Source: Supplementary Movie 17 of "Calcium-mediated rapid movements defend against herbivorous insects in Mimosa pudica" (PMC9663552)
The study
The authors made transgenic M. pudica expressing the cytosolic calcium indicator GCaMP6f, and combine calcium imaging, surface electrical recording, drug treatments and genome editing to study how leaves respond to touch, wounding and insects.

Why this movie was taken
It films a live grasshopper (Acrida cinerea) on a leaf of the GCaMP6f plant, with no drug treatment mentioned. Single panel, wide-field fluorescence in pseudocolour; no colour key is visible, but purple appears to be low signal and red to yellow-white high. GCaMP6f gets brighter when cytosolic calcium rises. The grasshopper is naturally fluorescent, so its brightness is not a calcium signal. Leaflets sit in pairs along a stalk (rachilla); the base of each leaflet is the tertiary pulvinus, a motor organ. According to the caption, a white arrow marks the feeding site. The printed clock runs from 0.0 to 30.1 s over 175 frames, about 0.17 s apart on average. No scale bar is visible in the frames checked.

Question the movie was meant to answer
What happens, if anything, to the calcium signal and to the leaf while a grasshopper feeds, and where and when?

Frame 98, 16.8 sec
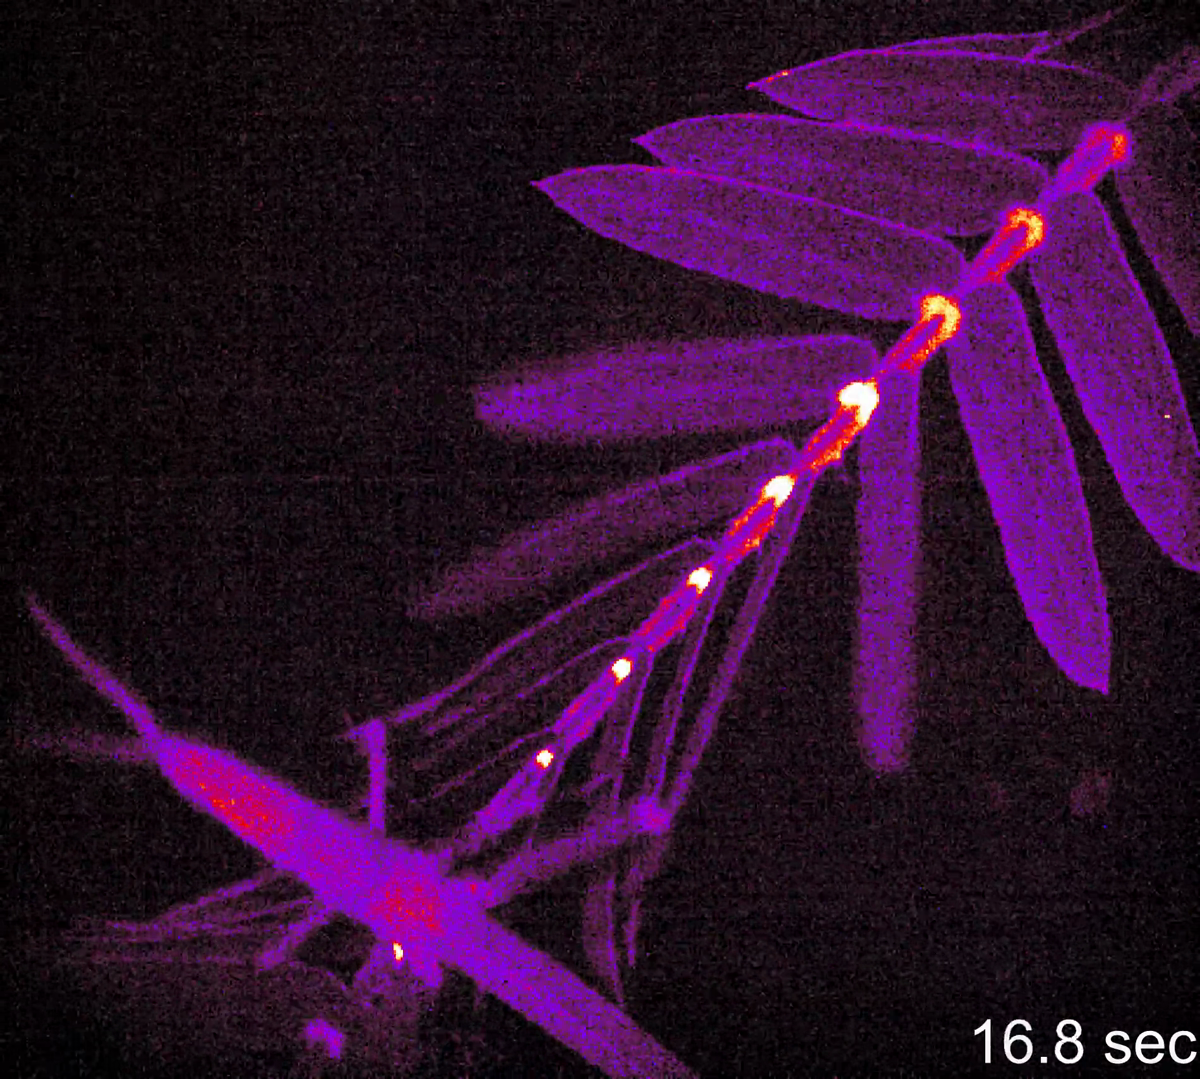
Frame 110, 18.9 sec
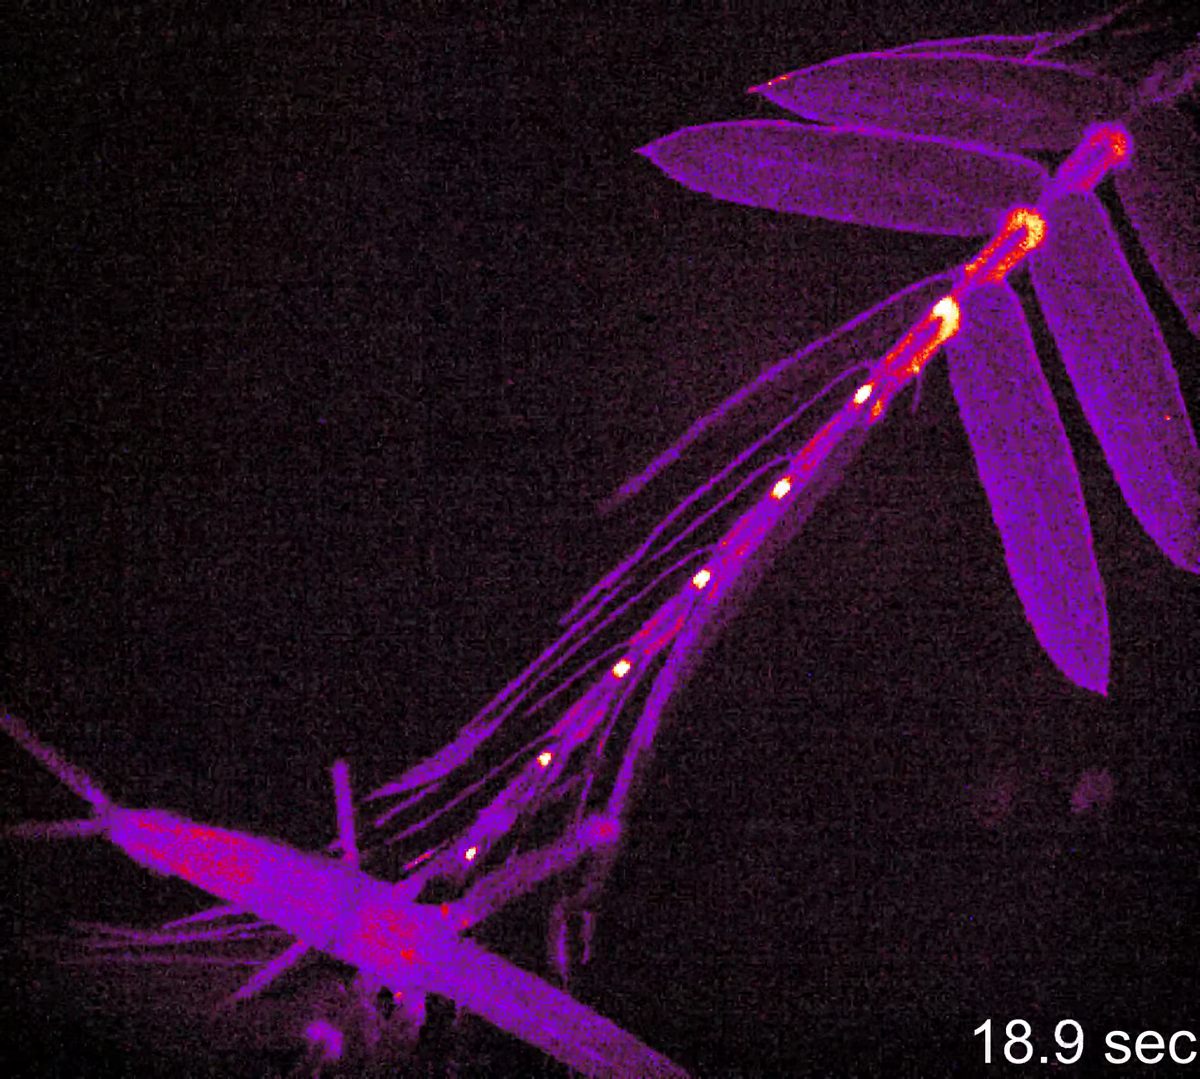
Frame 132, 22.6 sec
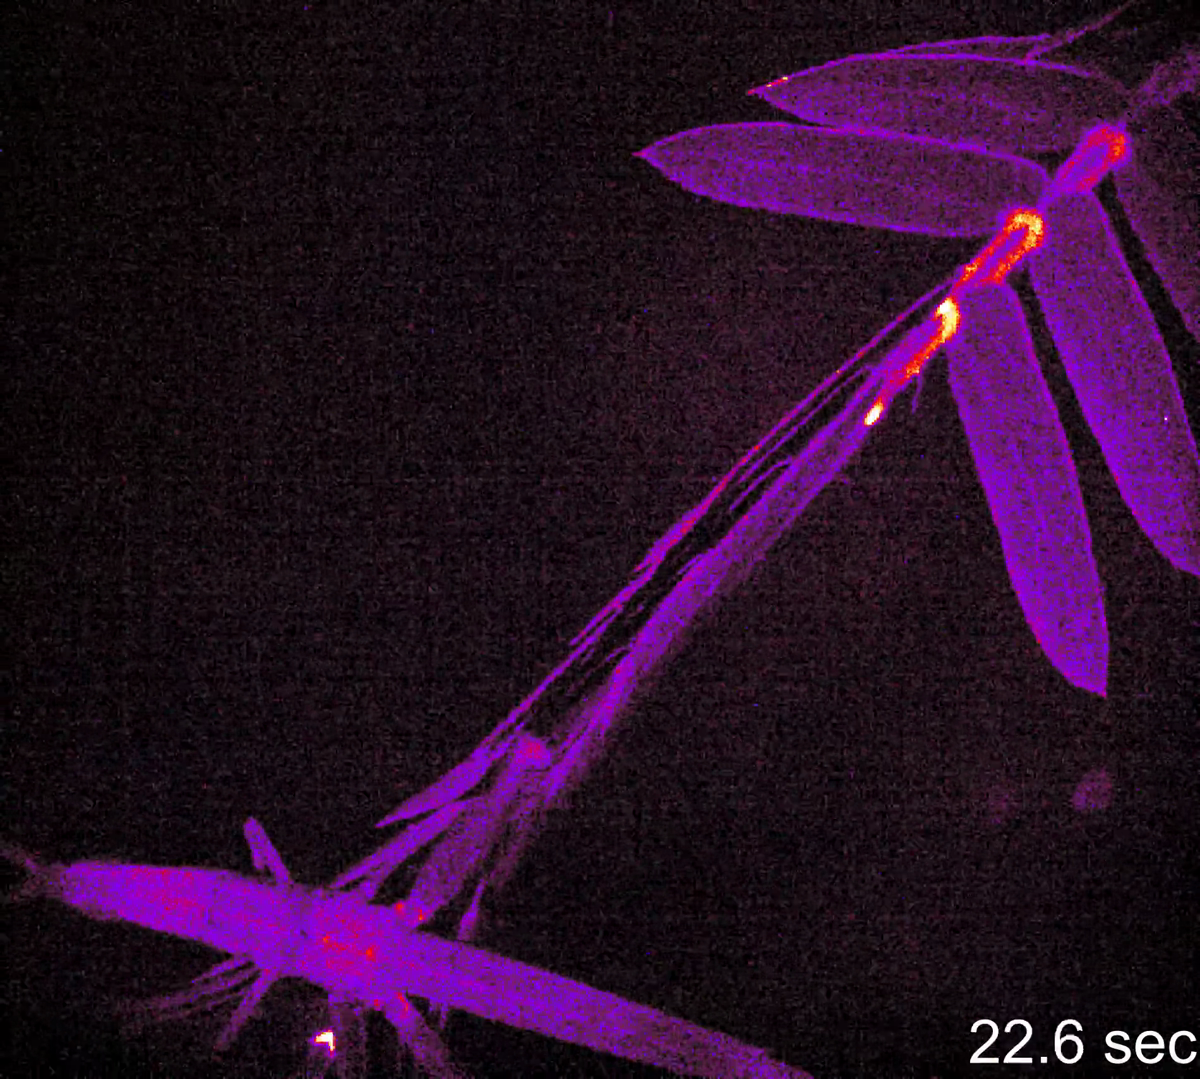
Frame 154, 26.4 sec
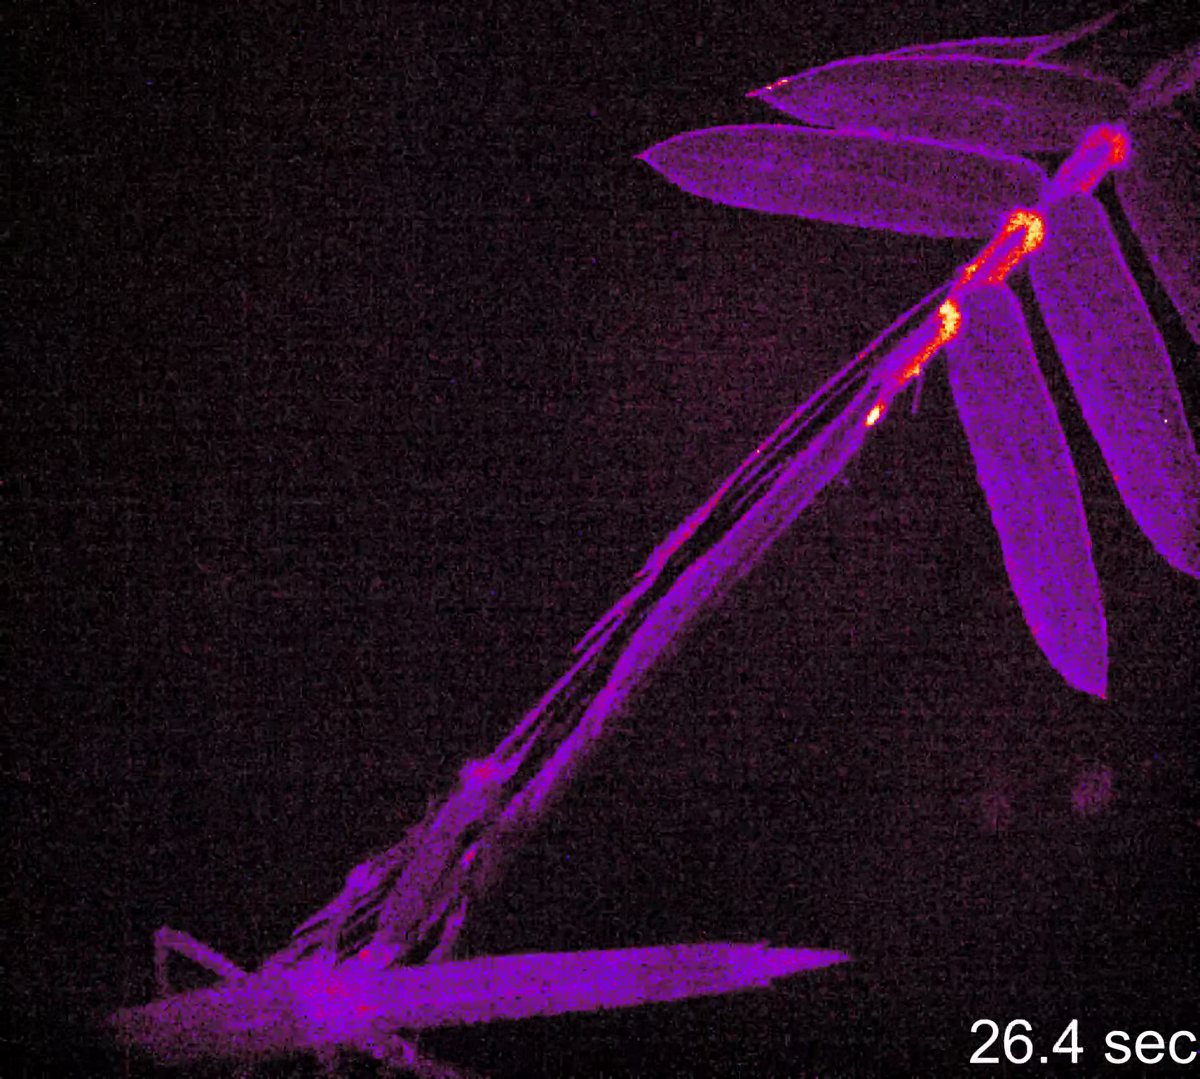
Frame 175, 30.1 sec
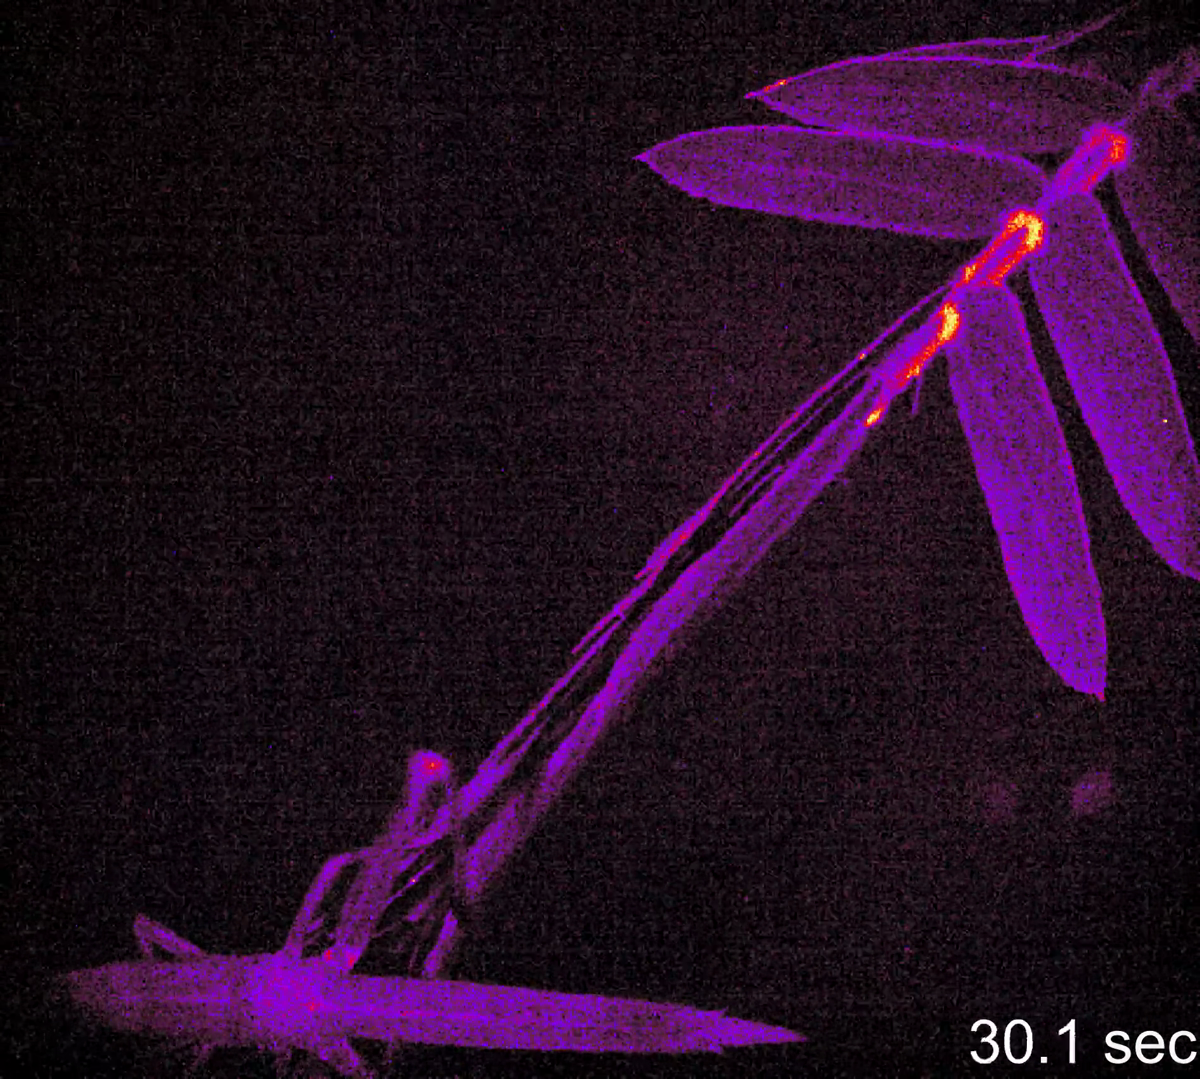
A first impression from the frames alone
A pulvinus pair splits: one half flares and its leaflet folds; the other half rises only slightly and its leaflet stays flat. Seen: from about 17.2-17.3 s only the half serving the leaflet on the bitten side flares fully. The partner half brightens a little, mostly where the two meet, and its leaflet stays flat to 30.1 s. The next pulvinus never flares. Inference: each half is its own excitable unit with a calcium threshold for movement, and the partner shows a sub-threshold rise. This is a rare paired control within one node. A partial rise without movement argues that the size or extent of the rise matters, though optical spill from the saturated half could mimic it.

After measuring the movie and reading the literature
One leaflet folds while its twin stays open
In one sensitive-plant leaf, as the folding wave set off by a grasshopper bite died out, the last leaflet pair split: one motor organ lit up fully with calcium and its leaflet folded, while its twin brightened only partly and its leaflet stayed open to the end of the film.

When a grasshopper bites a Mimosa leaf, calcium flares run along the stalk and leaflets fold pair by pair. Here the wave stops partway, and the last pair splits. This is one leaf and, cleanly, one node.

Nodes flare at frames 84, 88, 92, 95 and 101, so the final step is slow. Of four nodes measured by halves, three fire both halves together and one, the last, does not. There the left half saturates; the right goes from 188 to about 228 of 255, with at most a quarter of its pixels clipped. Its leaflet keeps its position and width to the end, while the same measurement catches neighbouring leaflets sweeping away. The next node shows only a drift near the noise.

Glare is not the whole story. The right half is slightly up at frames 98-99, before the left flares, and its far end is still raised at frames 125-130, when only the junction is bright. But no right-half pixel lies more than 8 pixels from a clipped one at frame 101, so glare may add to the peak. The early rise is also shared by both halves, and the adjacent stalk brightens, so the partial signal could be the stalk wave and not the motor cells.

Movie 18 films the same leaf at a second feeding. The spared half starts at 188, jumps to 252 in one frame, and its leaflet folds. It was neither dead nor jammed. That leaflet was then being eaten, so the stimulus differed. Next, the following node splits: right half saturated at frame 118, left at 206 with nothing clipped, left leaflet flat for about 36 frames. The insect lies over that node, and I did not see a full flare there before the left leaflet finally folded, so this case is weak. In the touch and scissor movies viewed, pairs act together, with about a frame of lead at most.

Seen: one-sided recruitment, a partial rise, later competence of the same half. Untested: cells of origin, a calcium threshold, and strands serving each side. Clipped display data cannot give amplitudes, and no electrical record exists for this leaf.

Fig. 4 displays the split and later marks the single half with one arrowhead, without discussion in the text I read. The nearest paper opened, PMC11516152, infers independent sides and signals that pass without folding, from leaflet motion alone. What is left as new is a look at calcium in both halves of one pair. Raw intensity per half against leaflet angle would decide.

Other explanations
1. Partner's rise is glare: about 5% as the whole cause. It persists in distal bins to frames 125-130 with only the junction bright; but some of the frame-101 rise may be glare, since all right-half pixels lie within 8 px of a clipped one.
2. Real rise, but in rachilla or junction tissue under the right half, i.e. the ordinary stalk wave rather than a sub-threshold rise in motor cells: about 30%. For: the early rise is shared by both halves, and rachilla N-1..N goes 110 to 154 at frame 100. One-sided recruitment would survive; the sub-threshold claim would not.
3. Equal rise, blocked leaflet: under 3%. Nothing touches it in movie 17, its rise did not clip as in other halves, and it folds in movie 18.
4. Node rotation or focus: about 5% for the rise; likelier for the later decline.
5. Bitten-side strands or chance excitability: undecided. The favoured side matches the bitten side in both movies (left in 17, right in 18), but 3 of 4 nodes in movie 17 fired both sides, and insect contact confounds movie 18.

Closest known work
Nearest opened: PMC11516152 (passages). After pinna removal in M. pudica, the near and far leaflet rows respond at different times; the authors suggest independent signalling pathways on each side, supporting Bose's two strands, and see signals pass leaflets without folding them. Same: side independence, signal without folding. Left as new: calcium seen in both halves of one node, with a partial rise and no folding in one.
PMC9663552 (source, opened): same leaf and event visible in Fig. 4, not analysed by halves.
PMC10198565 (passages): action potential blocked at the branch-stem junction, passing by summation with a variation potential. Same: failing excitation. Differs: electrical, other junction, no leaflets.
PMC7284940 (opened by keyword only, no match).
PMC7351144 (not opened, abstract only): flytrap closure and action potentials; analogy.
Six searches ran; older literature on one-sided leaflet closure is not covered.

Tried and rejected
Glare as the whole cause: rejected by persistence and halo range, though a contribution at frame 101 remains. Blocked or dead leaflet: rejected by movie 18. Rise confined to the junction: rejected by angular bins. A flare at N+1 in movie 17: not found by a measure that detects five other nodes. Further splits in touch and scissor movies: none lasting; in movie 2 one half leads at frame 85 and both are bright by 86; movie 3's one node flares whole; movie 10 has leaflets already folded. N+1 in movie 18 after frame 119: values not used, insect covers the node.

